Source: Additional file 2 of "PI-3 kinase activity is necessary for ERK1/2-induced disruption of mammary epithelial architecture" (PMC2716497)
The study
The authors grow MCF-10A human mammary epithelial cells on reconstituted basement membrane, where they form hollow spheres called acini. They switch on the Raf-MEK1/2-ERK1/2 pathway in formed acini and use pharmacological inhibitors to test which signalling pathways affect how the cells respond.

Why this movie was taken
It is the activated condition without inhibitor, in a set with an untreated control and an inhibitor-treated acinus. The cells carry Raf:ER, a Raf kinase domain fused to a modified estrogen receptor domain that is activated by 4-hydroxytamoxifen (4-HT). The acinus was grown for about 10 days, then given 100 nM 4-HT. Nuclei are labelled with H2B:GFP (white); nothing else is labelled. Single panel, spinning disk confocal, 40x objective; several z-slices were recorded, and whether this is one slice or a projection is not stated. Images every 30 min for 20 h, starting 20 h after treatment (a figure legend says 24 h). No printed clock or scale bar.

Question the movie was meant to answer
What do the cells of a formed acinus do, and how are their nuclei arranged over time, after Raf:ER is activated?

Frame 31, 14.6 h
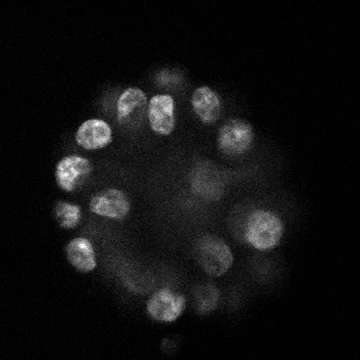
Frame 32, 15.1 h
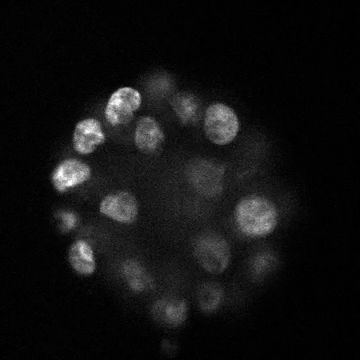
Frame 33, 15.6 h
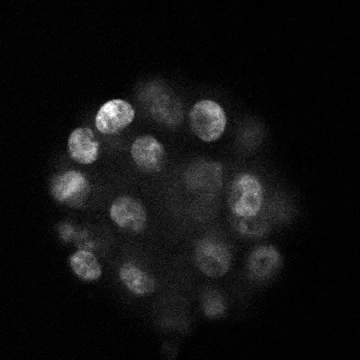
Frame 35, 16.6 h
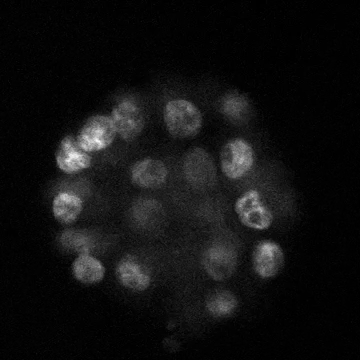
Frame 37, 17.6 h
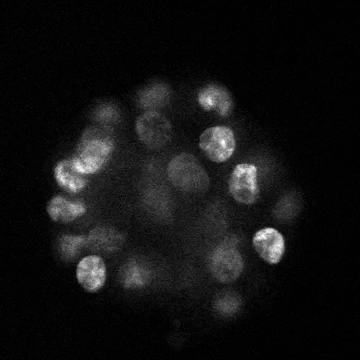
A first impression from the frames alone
Two inner cells converge on one point near the acinus centre, then blur together. Seen: two nuclei leave the rim at separate sites within about an hour (14.1-15.1 h). They do not travel in parallel. By eye their separation falls steadily from somewhat over two nuclear diameters at 15.1 h to about one at 17.1 h, and by 17.6-18.0 h they form one haze near the ring centre. The notes treat each as a cell passing over the shell's cap. Inference: two cells carried over a cap by one rigid or uniform current should not close on each other like this. Convergence needs a sink, either cells gathering at a pole of the shell or cells drawn into the lumen. The near-synchronous departures suggest a shared trigger such as pressure relief at the crowded side.

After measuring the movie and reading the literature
Two cells leave the rim, converge near centre
In one breast-cell ball with an activated growth signal, two cells leave different parts of the circulating outer ring within about an hour and draw close near the centre as seen from above, but one image plane cannot show whether they truly meet, and two inward paths would often end this close by chance.

After Raf activation the cells of this acinus circulate, and two of them leave the rim, one from the top and one from the left flank, and approach each other near the centre. Of 11 nuclei followed through the same frames only these 2 moved inward quickly. In the image plane the approach is real: their separation falls in 6 of 6 steps, from 128 to 18-24 px, or about four nuclear diameters to less than one. The riskiest link in the upper track survives an assignment test, and drift is far too small.

What cannot be shown comes next. There are no z-slices, scale, membrane label or second activated acinus, so neither a meeting in three dimensions nor entry into the lumen is established. The two nuclei do not visibly fuse: they are still resolved at 17.1 h, then the upper one fades and the left one persists as a haze. By eye the left one blurs first, but my texture measure overlaps between sharp and hazy nuclei, so it does not settle their depths.

Does convergence need a sink? No. The first reader is right that rigid rotation fails: it leaves 6.6-7.8 px of error where simulated rigid data leave about 4, against 4.4 for shared rotation plus inward movement. But the rim is not rigid, running at about 12 degrees per frame on the right and almost stalled at the bottom and lower right. Two cells ending at these radii would lie this close by chance in 26-40% of draws. A third cell that turned in from the top stopped well short of the centre. A shared target is therefore unsupported, and the pressure trigger is untested.

I slightly favour movement into the lumen or an inner layer over flow across the caps, because the upper nucleus looks sharp far inside the ring. That is inference, at about even odds.

Inner nuclei barely move in the control and the PI3K-inhibited acinus (1.4 and 1.0 against 7.2 px per frame). This repeats the paper's conclusion about motility and says nothing specific about convergence.

The source draws both paths in Figure 5b, ending close together; the passages read report motile cells and occupied lumens but not the approach. The nearest opened work elsewhere covers rotation of confined sheets and oncogene-filled lumens. What is left is one measured pair in a published acinus, a modest example of reported behaviour. The original z-slices would decide between lumen and cap.

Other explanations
1. Non-rigid flow over the shell caps, the meeting being a projection (about 38%). For: cells blur and fade near the centre; L blurs before U by eye. Against: U looks sharp far inside the ring. Texture values do not decide. Needs z-slices.
2. Rigid tilted rotation of the whole acinus (under 5%). For: it can shorten projected distances between opposite caps. Against: rms 6.6-7.8 against about 4 expected; bottom and lower-right nuclei are nearly still.
3. Identity swap or focus change (about 4%). For: 27 px step at frames 31-32; S3 nuclei sharpen in place. Against: assignment test favours the track in 3 of 3 flows; the authors drew matching paths.
4. True sink with a shared target (about 8%, inside the best explanation or rival 1, so not added to them). For: 2 tracks end 18-24 px apart. Against: given two cells ending at these radii, chance alone puts them within 23 px in 26-40% of draws and within one diameter in 60-67%. A third cell that turned in from the top reached only r = 63 px and another inner nucleus stayed near r = 30 px.
5. Shared trigger such as pressure relief: untested; departures about one frame apart, n = 2.

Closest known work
Nearest opened: PMC2716497 (the source; passages and figures). Same acinus; both paths plotted in Fig. 5b; motility and occupied lumens reported. What is left as new is only the measured approach of one pair and the failure of a rigid-rotation model.
- PMC4686989 (opened, passages): models coherent rotation of confined sheets, including annuli, and cites experiments on rotating mammary acini. Same: circulation of a closed epithelium. Differs: 2D model; no rim-to-lumen entry in the passages read.
- PMC7373425 (opened, passages): light-sheet imaging of oncogene-induced mouse mammary acini; filled lumens. Same: oncogene-driven lumen filling. Differs: mouse cells; no converging tracks in the passages read.
- Not opened: Pearson and Hunter 2007 (reference 25 of the source), the closest likely precedent, is known only through the source's description of ERK1/2-induced motility within acini; its movies could already show this. PMC3277511 and PMC3297969 are not in the open collection and are not used as evidence.

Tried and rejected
- Rigid sphere rotation, same and opposite caps, radii 90-150 px, with simulated rigid controls and noise resampling: rejected.
- Acinus drift: rejected.
- Identity swap at frames 31-32: not favoured.
- Fusion of the two nuclei: not supported.
- A common target, from closeness alone: not supported; chance gives 26-40%.
- Depth from texture or edge sharpness: first ratio too noisy; the noise-corrected version still overlaps between sharp and hazy nuclei.
- Inner-blob counts as lumen filling: rise in all 3 movies, including the static ones, so not used.

